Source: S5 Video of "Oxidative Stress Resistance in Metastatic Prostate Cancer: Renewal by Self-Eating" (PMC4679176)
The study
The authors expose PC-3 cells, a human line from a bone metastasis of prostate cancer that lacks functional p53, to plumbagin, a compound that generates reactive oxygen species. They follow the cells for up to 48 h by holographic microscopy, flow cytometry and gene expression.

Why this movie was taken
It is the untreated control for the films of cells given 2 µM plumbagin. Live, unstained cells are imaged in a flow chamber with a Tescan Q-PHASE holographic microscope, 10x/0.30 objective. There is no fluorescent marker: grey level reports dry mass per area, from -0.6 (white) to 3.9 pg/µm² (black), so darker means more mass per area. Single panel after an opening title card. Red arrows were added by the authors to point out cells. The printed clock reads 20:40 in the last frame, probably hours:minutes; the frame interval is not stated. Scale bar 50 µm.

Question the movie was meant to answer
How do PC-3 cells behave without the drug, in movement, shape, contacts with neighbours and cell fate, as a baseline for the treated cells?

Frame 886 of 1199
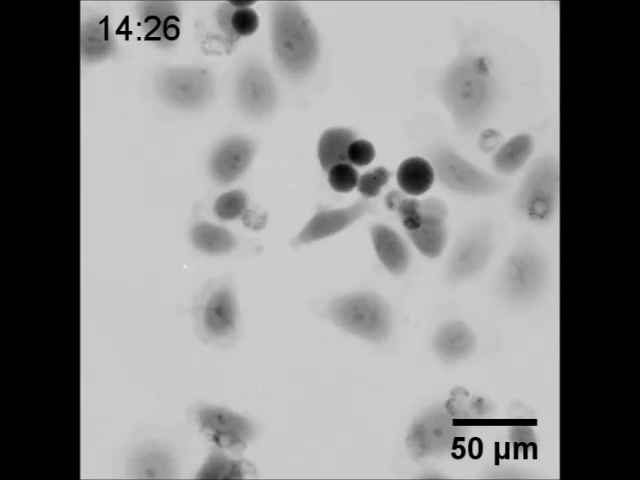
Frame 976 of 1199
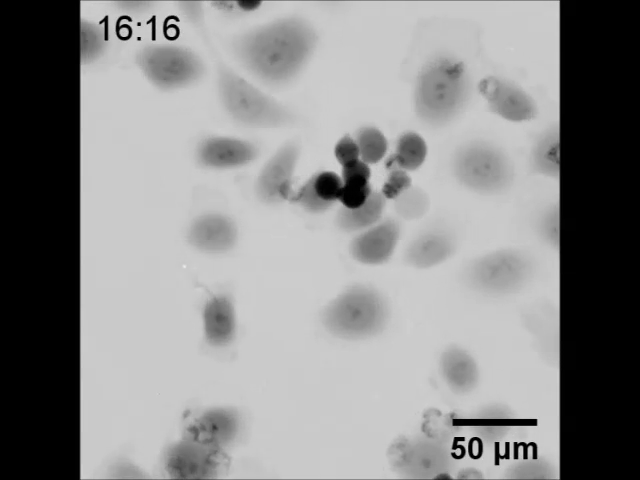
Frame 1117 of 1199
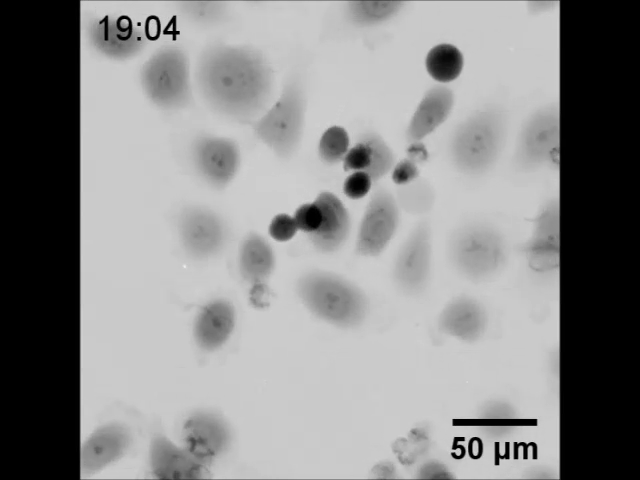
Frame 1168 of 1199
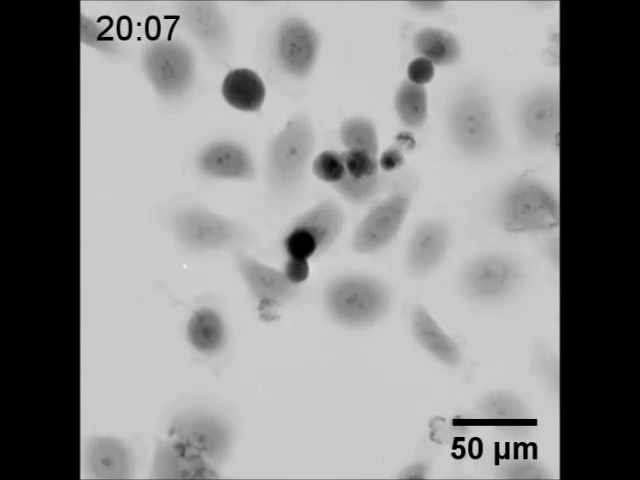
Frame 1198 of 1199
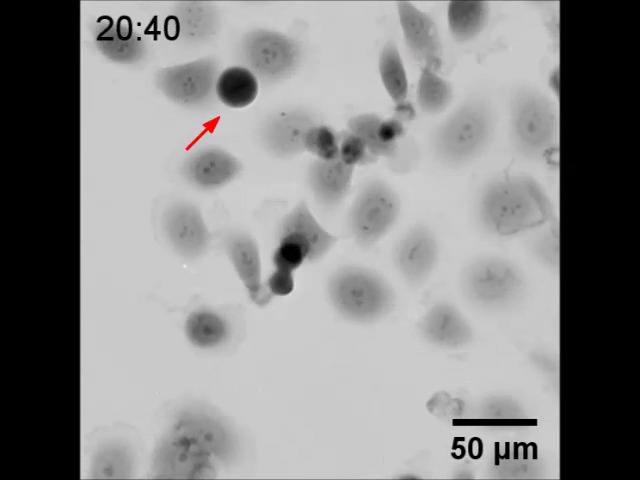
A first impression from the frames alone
Dense daughters stay unspread and travel with a spread host cell: possible cell-in-cell (entosis-like) event or dorsal attachment in the untreated control. Seen: after the central divisions, dense round bodies stay compact to 20:40 with open substrate nearby. The darkest one keeps overlapping one spread cell (18:38 to 20:40) as both shift position. Established: entosis can be triggered by matrix detachment or mitotic rounding. Inference: a weakly adherent daughter could be riding on its neighbour or be partly engulfed by it. Projected mass alone cannot tell these apart, since both sum to a dark overlap. This matters because any cell-in-cell count in the plumbagin films needs a control rate.

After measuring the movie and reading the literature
Round cell perches on neighbour, not clearly swallowed
In one untreated prostate cancer culture, a round cell stays on or against a spread neighbour for over three hours; its changing overlap fits perching better than being swallowed, but depth was never imaged.

The first reader saw two dense round bodies travelling with a spread cell in the untreated PC-3 control and asked whether one was being swallowed. The tests that would decide this, depth imaging, a membrane or vacuole marker and unclipped mass, cannot be run on this movie, so the answer is a judgement.

The bodies are real. From about frame 1025 to the end, roughly 3.5 h, two compact round cells stay with one spread cell, which moves about 30 µm. Three corrections apply. Only one body persistently overlaps the spread cell. It is dark only where it overlaps: its free part reads about 2.0 pg/µm2. And descent is only partly shown: a daughter of the division at about frames 931-957 rides its spreading sister at 959-975, but identities are lost in a pile-up until about 1021.

If the round cell were enclosed, it should stay inside its host. In 18 of 23 sampled fits up to frame 1159 only 38-70% of its disc lay inside, but in the last 5 it was 79-100%, which goes against my reading. The host outline is poorly fitted, and fits after 1161 fail. A crescent is visible outside again in all 6 frames viewed from 1189 to 1199. The saturated area ends at 60 µm2, after a high of 142 µm2 at 1175. A three-cell column also came apart by frame 1025. Frame 1181 looks like a phase-unwrapping error and is not counted.

The movie offers two comparisons with known endings. In both, a daughter overlapped its sister, gave the same dark disc, then slid off and spread, after about two hours and one hour. So 2 of 2 look-alikes were perching. The third stayed longer and never left before filming stopped.

I infer perching at about 75%, with stalled entotic invasion at about 15%, since early invasion also leaves the cell partly outside. The treated entosis in S1 merges into one outline and S2 shows a pale vacuole; neither appears here, though a thin rim could be missed at this magnification. What holds the cell there is untested.

In the passages and figures examined, the paper reports entosis only under plumbagin (2.5%) and uses this movie for division and motility. Mitosis-driven entosis and attachment stages with exit of inner cells are known in other lines. What remains is a caution from three stackings in one field: such overlaps can mimic cell-in-cell structures in projection. No rate follows.

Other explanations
1. Stalled or partial entotic invasion, B indenting H without closure: about 15%. For: attachment and crater stages are known before closure; mitotic rounding can trigger entosis; the stay is long; overlap is high at 1135-1177. Against: partly outside again at 1189-1199; lens back to 60 µm2; 2 of 2 look-alikes slid off.
2. Completed cell-in-cell, possibly with exit: about 4%. For: high overlap at 1135-1177, and inner cells can exit (4 of 13). Against: crescent outside before and after; no rim; in S1 the pair merges into one outline, in S2 the inner cell stays within one outline.
3. Dying or detaching cells stuck to H: about 4%. For: a separate dense pair to the right shrinks and becomes textured (p95 about 3.5-3.7 pg/µm2). Against: A and B stay smoother and less dense.
4. Optical overlap without adhesion: about 2%. Against: company kept while H moves about 30 µm and A and B swing around it.

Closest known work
Nearest, opened by passage: PMC5505699 (eLife 2017), mitosis-driven entosis in adherent cells, with daughters entering neighbours or each other during or after division, constitutively in MCF7 and HCT116. Same: rounded post-mitotic cells meeting adherent hosts without drug. Differs: internalisation shown in 3D; the passages read did not show PC-3 cells.
Opened by passage: PMC5624876 (Sci Rep 2017), attachment, cavity and crater stages in attached A431 and MCF7 cells; inner cell exited in 4 of 13. Same: a round cell on a spread cell. Differs: enclosure shown by electron microscopy.
Opened in passages: PMC4679176 (source), PC-3 entosis and cannibalism under plumbagin.
Abstract openings only, not opened: PMC4949487 (spindle tilt), PMC7423972 (mitotic rounding).
Left as new: only that three such stackings occur in one untreated PC-3 field and that two resolved by sliding off; no new mechanism.

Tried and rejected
- Tracing A and B to one division: lost in the pile-up at 975-1021; at least one interphase neighbour also joined the pile, so one of them may not be a daughter.
- Additivity or integrated mass of the overlap: blocked by clipping near 3.7-3.9 pg/µm2.
- Fit of two caps plus an ellipsoid: usable for B to about 1161, host outline poor, fails later; its high inside fractions at 1135-1159 go against my reading and are reported. Raw lens area used as a check.
- Vacuole rim: none seen in 22 contour maps or the enlargements; a rim near 1 µm could be missed.
- A census of all divisions and stackings was not made, so there is no rate.
- Other movies sampled as stills, not tracked.
- Searches for daughters riding sister cells gave no direct match; they cover titles and abstracts only.
- Dropped from my first version: the statements that the host moved several cell diameters (measured about 30 µm) and that the crescent was visible up to about 1150 (fits show it clearly only to about 1129, then again at 1189-1199).

